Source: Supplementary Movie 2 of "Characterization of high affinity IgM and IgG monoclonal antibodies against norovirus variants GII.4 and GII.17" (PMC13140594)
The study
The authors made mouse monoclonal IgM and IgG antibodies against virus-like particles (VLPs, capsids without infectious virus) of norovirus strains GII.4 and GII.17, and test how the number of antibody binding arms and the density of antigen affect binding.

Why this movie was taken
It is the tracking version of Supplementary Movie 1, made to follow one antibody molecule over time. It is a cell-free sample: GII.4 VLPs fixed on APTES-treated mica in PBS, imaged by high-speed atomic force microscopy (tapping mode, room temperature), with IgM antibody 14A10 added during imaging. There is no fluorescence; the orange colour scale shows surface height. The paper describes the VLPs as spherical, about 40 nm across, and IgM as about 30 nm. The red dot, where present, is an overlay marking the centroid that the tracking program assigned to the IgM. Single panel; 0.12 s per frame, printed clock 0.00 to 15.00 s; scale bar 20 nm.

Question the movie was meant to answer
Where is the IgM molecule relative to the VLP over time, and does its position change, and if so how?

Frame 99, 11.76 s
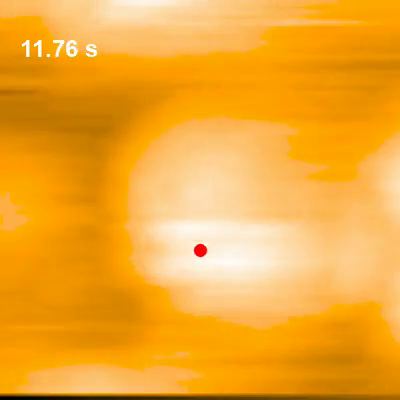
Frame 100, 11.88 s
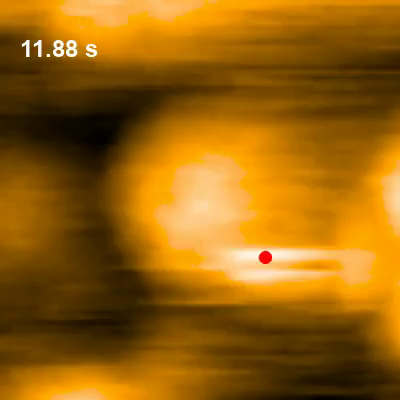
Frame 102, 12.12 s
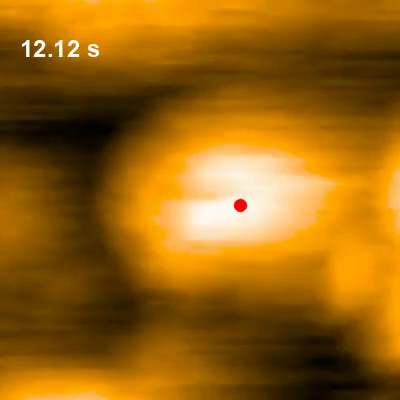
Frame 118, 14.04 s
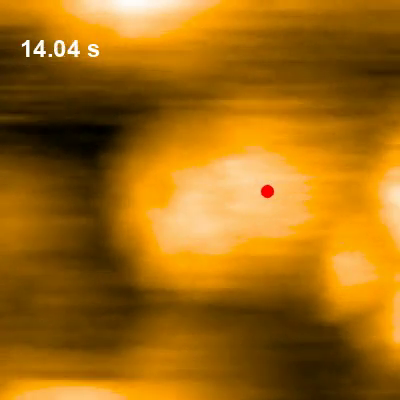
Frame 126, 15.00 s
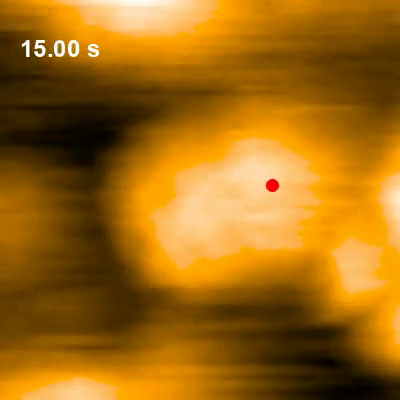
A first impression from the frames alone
IgM-like cap changes from a tall, changeable form to a low, quiet patch at one site. Seen: the cap at 12.12 s is tall and broken. From 13.08 s the same shoulder carries a low patch (notes: about 7 nm high early, 4-5 nm at its thinnest, 5-6 nm at the end; 600-700 nm2). Its centre then moves under about 1.5 nm per frame for the last second. Earlier holds were taller and kept reshaping. Established: IgM is flexible and can be planar or staple-like, with Fabs bent down onto a polyvalent antigen. Inference: the molecule may pass from a raised, few-arm state to a flattened, many-arm state, and the thinning would be the visible sign of avidity being built. A different molecule, a partly lost antibody or tip compression could look the same.

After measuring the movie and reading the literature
One antibody bump gets lower, then partly recovers
In one event on one virus-like particle, an antibody-like bump became about a third lower within 1.5 seconds while shifting a few nanometres towards the next particle, then partly rose again; the recording cannot show whether it gripped with more arms.

The tests that would decide this case are missing. There is one event on one capsid in one recording; the only other movie is the same recording. Bound arms cannot be counted, tip force was not varied in these files, and the movie ends with the patch still on, so height cannot be tied to residence. The one link that could be tested, between low height and stillness, was not found.

What is seen is a real lowering. Each frame is coloured to its own maximum, so I used the scales printed in Movie 1 to recover heights in nanometres and subtracted the bare capsid. The bump falls from 8.2 nm at 12.12 s to about 5.2 nm around 13.4-13.9 s, then returns to 6-6.6 nm. A fixed box on the shoulder agrees, while the far side of the same capsid barely changes.

The site is not quite constant. The edge nearest the capsid's top retracts, and the best fit moves the patch outward by 0.5-5.3 nm. Area and apparent volume fall too. I first took this as sliding into the notch between particles. A check spoke against that as the full cause: a change of height fits better than a shift in 12 of 12 comparisons, and in 73 earlier frames height does not fall with distance from the top. My tip model also predicts too little height loss. The lost area and volume are less telling, since both fall with distance in earlier frames as well.

Flattening therefore stays possible. At similar distance the late patch is lower than earlier ones but not smaller, though that comparison mixes sides of the capsid and partly scanned frames. Against flattening, the footprint shrinks during the event and height partly returns. The end is not unusually quiet: flicker relative to height is 0.11 against 0.13-0.14 in tall holds, and the authors' dot is steadier in one of them. The long hold of frames 34-75 instead grows taller as its area falls.

I favour the load re-seating or tilting over the shoulder (about 40%), ahead of partial loss (25%), flattening onto more arms (20%) and tip effects (10%). These are inferences.

The paper reports sliding and confined motion, not height over time, and its snapshots stop at 7.44 s. The nearest opened precedent watched IgG go from one-arm to two-arm binding by HS-AFM on DNA origami; IgM arm pivoting is known from cryo-EM. What remains new is one unexplained event.

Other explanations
1. Loss of part of the load (a second antibody, or a loosely held part): about 25%. FOR: height, area and volume fall together (height-area rho 0.87, height-volume rho 0.91). AGAINST: gradual, and partly reversed. The volume loss is weak evidence, because volume also falls with distance from the pole in earlier frames. At similar distance the earlier median volume is about 2360 nm3 (16 frames, from the a check listing), so the late 2240-2840 nm3 is not unusually small.

2. One IgM flattening to more arms (finder's reading): about 20%. FOR: the local height drop is real and not explained by distance. At similar distance the late patch is lower (5.2-6.1 against about 7.4 nm) but not smaller in area (605-731 against about 560 nm2) or volume. IgM arms can pivot out of plane. AGAINST: within the event the footprint shrinks; the height partly returns; no link to stillness; no residence can be measured. The matched comparison mixes different sides of the capsid and earlier frames cut by scanning.

3. Tip compression of the soft antibody or force drift: about 10%. AGAINST global drift: the far side of the capsid is nearly stable. Local compression is untested. The pole region falls 1.6 nm, mainly as the cap leaves it, and the top neighbour reads up to 2.7 nm above its bare level.

4. Other, including a newly arrived molecule still settling: about 5%. Frame 101 shows excess at both the lower and the upper site; a single hop during the scan would look the same.

Colour autoscaling is rejected as the cause.

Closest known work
Nearest opened: PMC7305102 (passages): HS-AFM of single IgGs on DNA-origami epitopes going from wandering to monovalent to bivalent binding, in replicated events. Same: avidity being built, watched in single antibodies. Differs: IgG, known epitope spacing, visible arms. Left as new: only a single unexplained lowering of an IgM-like bump on a capsid.

PMC9588798 (passages opened): cryo-EM of IgM arms pivoting in and out of plane, and the extra bending needed for the staple form. Same: the freedom the idea needs. Differs: no time course, no virus.

PMC13140594 (source, opened): IgM sliding on the VLP, and valency effects by SPR; no height over time.

PMC8876274 and PMC6981440: search results only, not opened; HS-AFM of IgG and complement on membranes.

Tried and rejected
- Autoscaled colours: rejected after decoding; frames 98-99 (maxima 35.5 and 36.4 nm) give normal caps.
- Choice of bare set, row correction, and thresholds of 1-4 nm: same direction each time.
- Pure sliding down the slope as the whole cause: my own first explanation, rejected for height. Scaling fits better than shift in 12 of 12 comparisons, and in 73 earlier frames peak does not fall with distance. The rigid-cap simulation also under-predicts the peak loss.
- Volume loss as proof that load was lost, or that flattening is wrong: rejected, since volume also falls with position.
- Red dot as a jitter measure: not used for biology; it sits at one value for most of frames 33-49 and looks snapped to a grid.
- Movie 1 as a replicate: same recording.

